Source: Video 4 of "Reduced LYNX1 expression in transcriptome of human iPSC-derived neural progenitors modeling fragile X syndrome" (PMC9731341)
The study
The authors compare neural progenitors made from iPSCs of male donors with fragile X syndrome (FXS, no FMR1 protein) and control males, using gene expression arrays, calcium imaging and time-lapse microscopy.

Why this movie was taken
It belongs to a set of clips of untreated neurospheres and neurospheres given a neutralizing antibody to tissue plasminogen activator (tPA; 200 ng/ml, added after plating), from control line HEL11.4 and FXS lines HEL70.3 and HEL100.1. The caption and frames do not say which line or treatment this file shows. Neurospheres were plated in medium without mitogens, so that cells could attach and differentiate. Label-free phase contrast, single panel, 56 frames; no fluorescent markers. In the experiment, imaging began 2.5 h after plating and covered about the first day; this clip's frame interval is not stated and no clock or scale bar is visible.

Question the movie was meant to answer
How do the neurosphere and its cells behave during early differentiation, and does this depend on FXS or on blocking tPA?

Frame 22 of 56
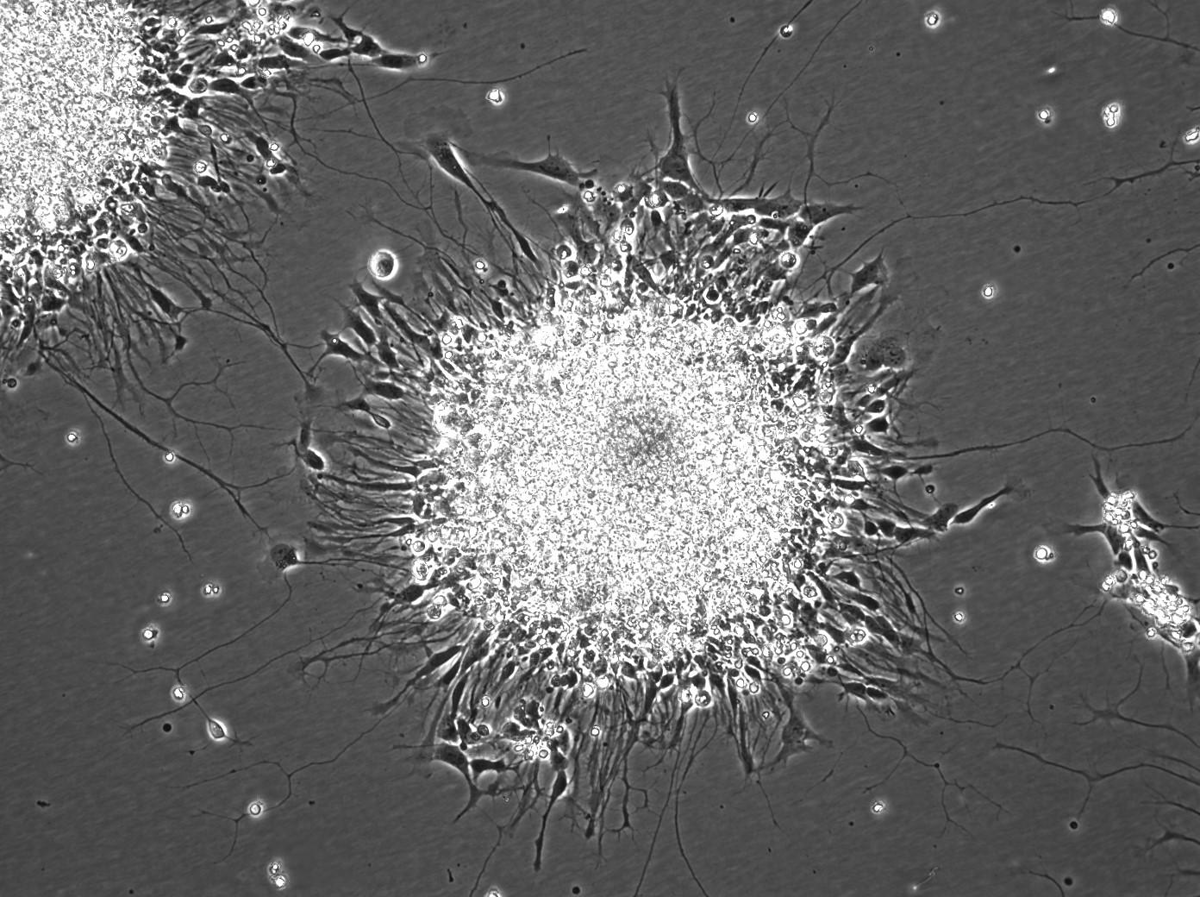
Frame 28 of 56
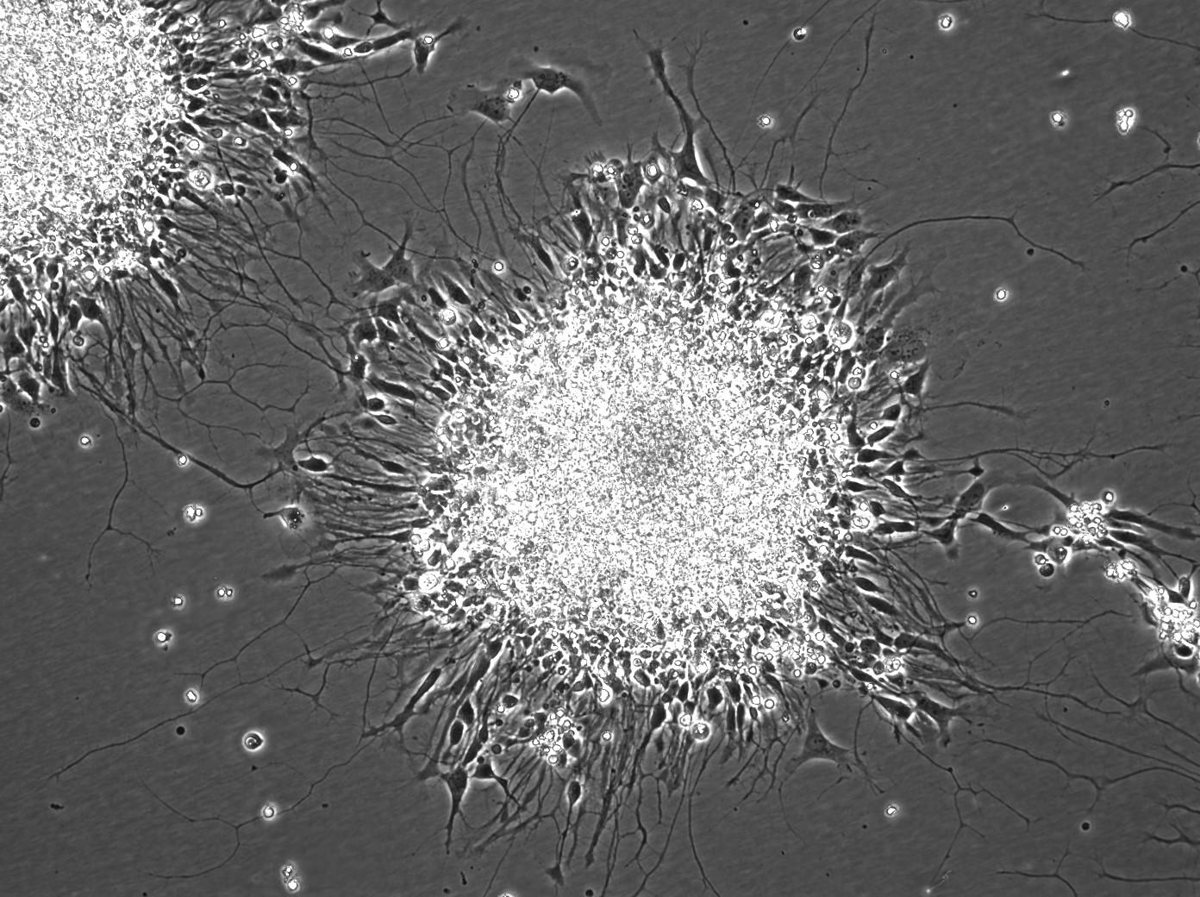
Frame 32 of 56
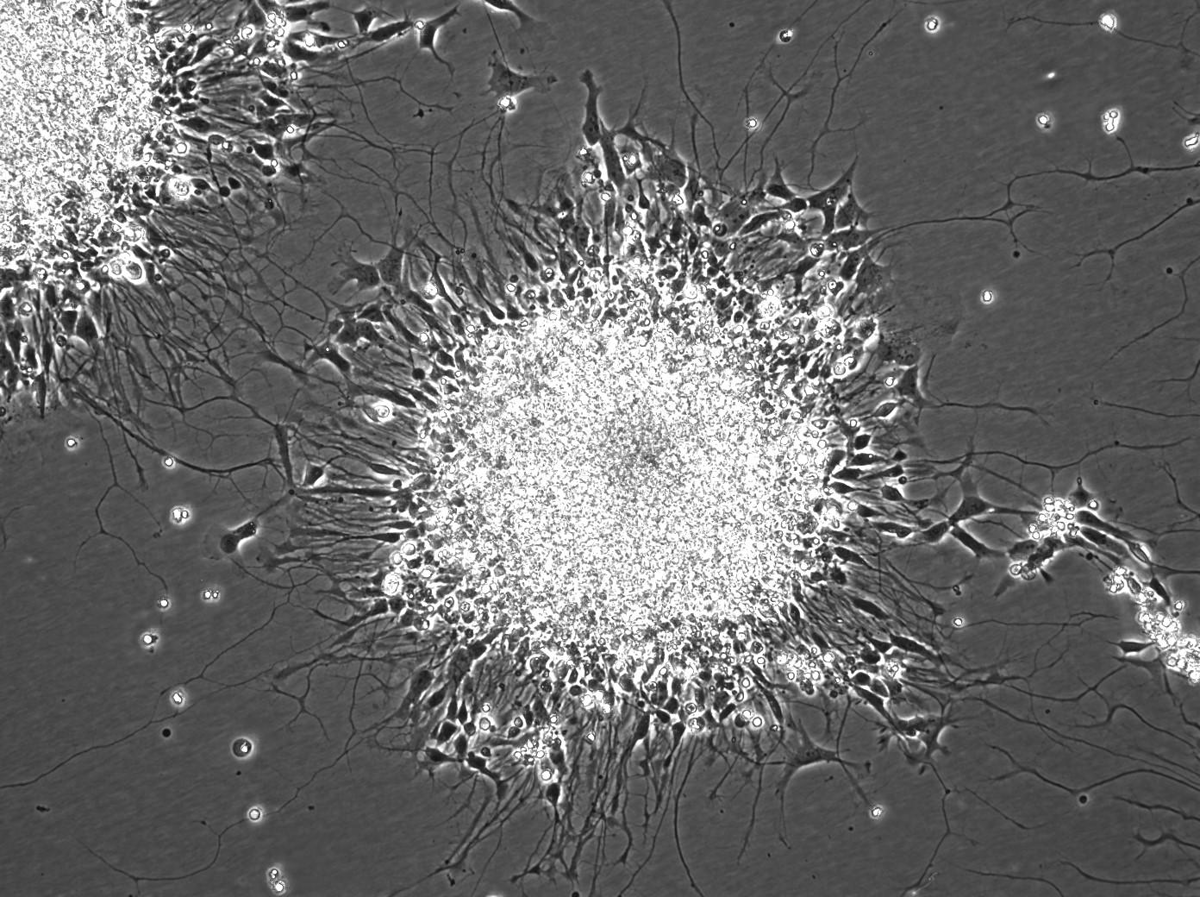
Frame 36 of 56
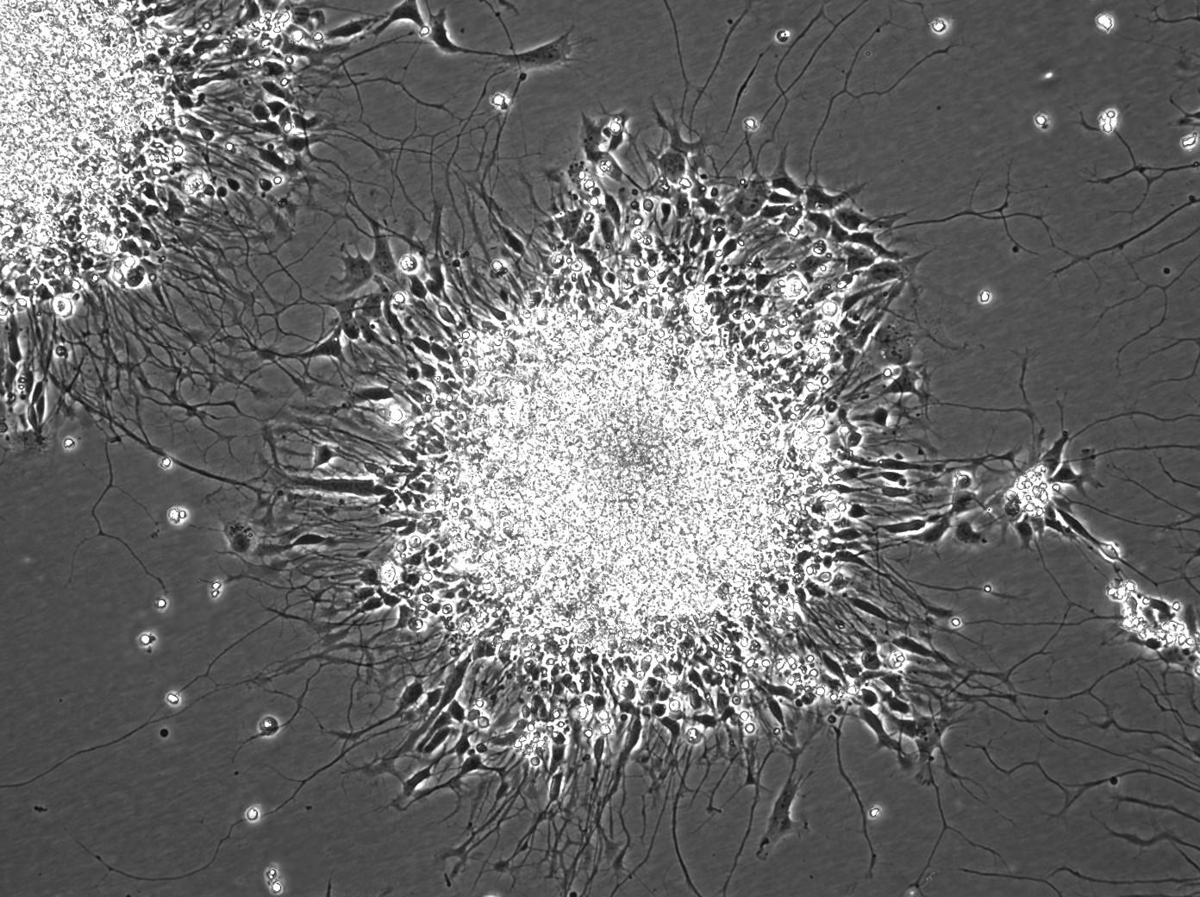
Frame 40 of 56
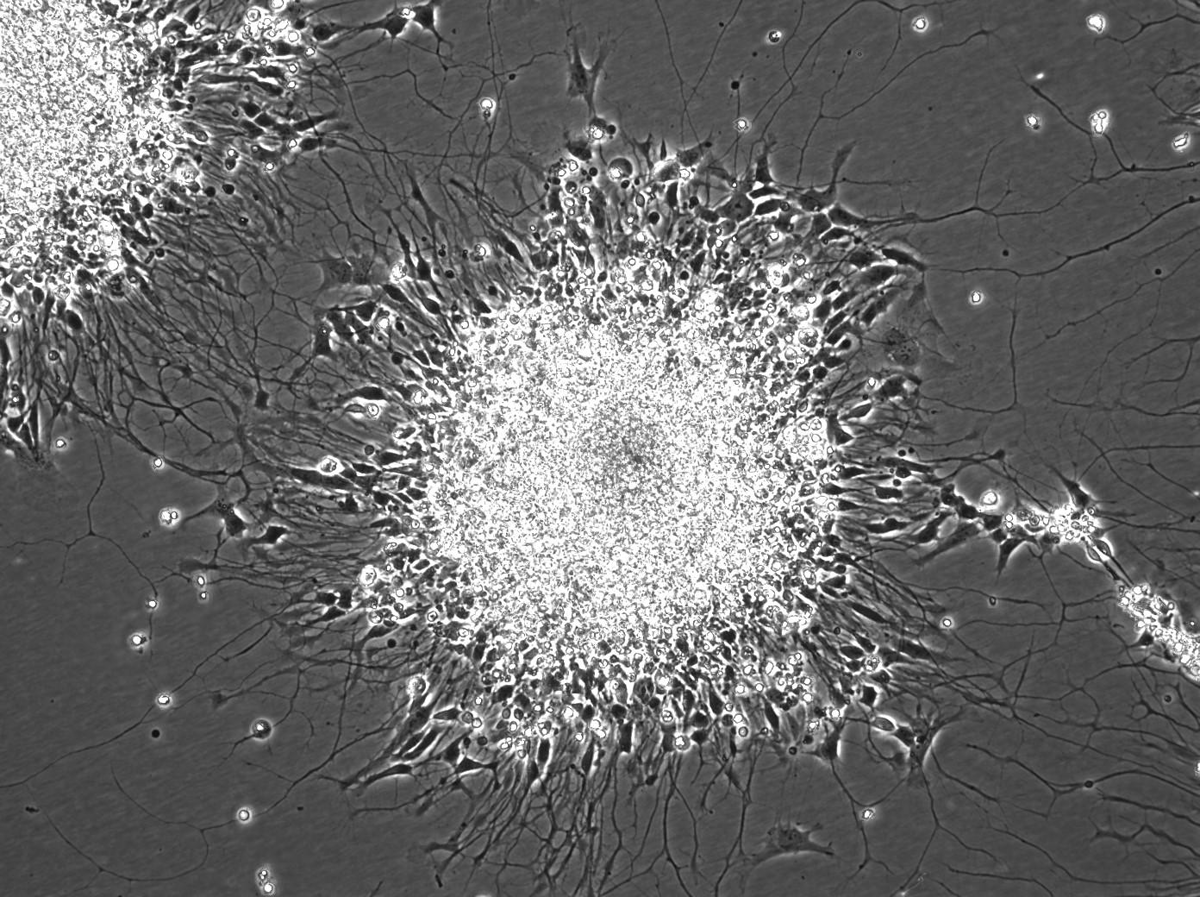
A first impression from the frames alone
Tug-of-war over a small cluster: joined to the sphere, compacted, stretched into a chain, then drawn to the rival aggregate. Seen: the sphere's file and the cluster touch by about frame 26. The cluster tightens into a knot (33-36), becomes a continuous chain (37-41), stretches into a band joined to the larger aggregate (42-44), and ends as refractile knots linked to the sphere mainly by fine fibres (55-56). Known: cadherin contacts and actomyosin let cell groups pull on one another. Inference: cell allocation between neurospheres may depend on competing tension and cohesion as well as on single-cell migration. That would confound any migration score taken from spheres plated close together.

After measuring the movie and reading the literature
Restless cell lobe touches sphere, rejoins its parent
In one movie, a lobe of a neighbouring cell aggregate crept out, touched a neurosphere, balled up and partly rejoined the aggregate it came from; because it had made one similar trip before touching the sphere, the movie does not show that the two groups were pulling on it.

What cannot be tested comes first. Pulling needs a cut, an inhibitor, labelled cells or fast imaging; this file has none. It holds one contact event, in one of six movies, with line and treatment unstated.

The events are real, but the first reader misread where the cluster came from. It is the tip of the aggregate at the right edge, continuous with it through most of the first 25 frames. It advanced, met the sphere's outgrowing cells at frames 26-27, rounded into a knot at 33-36, lengthened into a chain at 37-41 and joined its parent in one band by 43. At frame 55 a separate knot lay about 50 px closer to the sphere than before contact. It went part of the way home and balled up between the two.

The best built-in control comes before contact. At frames 4-7 the same aggregate sent a lobe toward the sphere, its leading edge moving from x=1150 to 1078; it sent another at 8-10 and had withdrawn to 1138 by frame 16. So one of two excursions began with no visible sphere contact, although neurites were near during the later withdrawal. The second approach also began about ten frames before cell-body contact, at 3-5 px per frame.

Some measurements favour pulling. The edge jumped 58 px at contact, more than any earlier step; mean step size rose from 8.9 to 13.2 px; and the brightest ridge quickened to 7 px per frame, although the fitted leading edge did not. At the single bridge break, frames 45-46, edge steps were only 6-10 px with a change of sign. Frames are probably 25 minutes apart (inferred), so fast recoil could be missed. Knot texture changed too much to tell whole-body transport from crawling or exchange. Tension is neither shown nor excluded; self-driven motility plus cohesion is the simpler account, at about 65%.

In three of five other movies (2, 3, 5), satellites or spheres touched the main sphere and stayed joined. None had a lobe between two groups.

The source paper's passages read do not discuss the event; it measures longest process and core area, shows attached satellites in Fig 3A, and plots no migration score. Motile, fusing neurospheres and ganglia are described in PMC10557225 and neurosphere fusion in PMC3367915; mutual traction between clusters is proposed in PMC3222678. What remains new is one minor sequence in human progenitors, its cause untested.

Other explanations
1. Two-sided tug-of-war under tension as the main driver (about 15%). For: straight strands, 58 px jump at contact, faster ridge, larger steps. Against: one earlier excursion without visible contact, no visible recoil at 1 of 1 natural breaks, incomplete return. The recoil test is weak: frames are probably about 25 min apart (24 h over 56 frames, inferred), elastic recoil takes seconds to minutes.
2. Towing by sphere neurites (about 15%). For: a fibre seems to reach the lobe by f24 and neurites are nearby from f12-13. Against: the first outward excursion preceded them. Fibre length and straightness were not measured.
3. Drift, focus or spliced frames (under 2%). Drift was removed; debris mostly stays within about 2 px, with some failed matches; no repeated frames.
4. Cell exchange rather than transport of one body (about 3% as whole account, not resolved). Knot patches match at NCC 0.30-0.67; debris at 0.36-0.95, mostly above 0.6. Single-cell identity is lost between frames.

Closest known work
Nearest opened: PMC10557225 (passages read). Time-lapse of enteric neurospheres and ganglia that are motile, change shape, migrate along neurite bundles and fuse, with cells moving in and out. Same: restless cohesive clusters in a neurite network. Differs: mouse enteric cells; no lobe that splits off, touches a neighbour and partly returns was found in the passages read. What is left as new is only that one sequence in human iPSC-derived progenitors.
PMC3222678 (passages read): rat hippocampal clusters linked by fasciculated neurites migrate and merge; authors infer reciprocal traction, the stronger cell dragging its neighbour. Same: competing pull as a model. Differs: patterned islands, days in culture, tension inferred from straight neurites.
PMC3367915 (passages read): neural stem cells and neurospheres adhere in about 5 s and fuse; it cites earlier time-lapse of neurospheres drawn together in 0.5-3 h. Differs: optical trap.
PMC6783273 (passages read): cortical migration and clustering under PKC control; more distant.
PMC4448751 (passages read): adhesion of enteric ganglion cells; no tension passage found.
PMC13615234 and PMC5478281: abstracts only, not opened.

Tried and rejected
Drift and splice artefact: measured and rejected. Patch tracking of the knot: too weak to prove transport as one body; its first debris control was misplaced and was redone. Recoil at the natural break: no jump found, but n=1 and sampling too slow for a strong negative. Bright-mass flow: no lasting transfer from the gap to the aggregate, though a temporary dip at f45-47. Ridge track over f36-46 (+11 px/frame) was not used as return speed, because the brightest point jumps 48 px at f42-43, when the lobe and aggregate merge in the mask. Automatic sphere-front measure failed after f27. Video 2 late drift failed. Literature search on neurosphere spacing gave no direct test in titles and abstracts. Bridge width and neurite straightness were not measured; no calls remain.

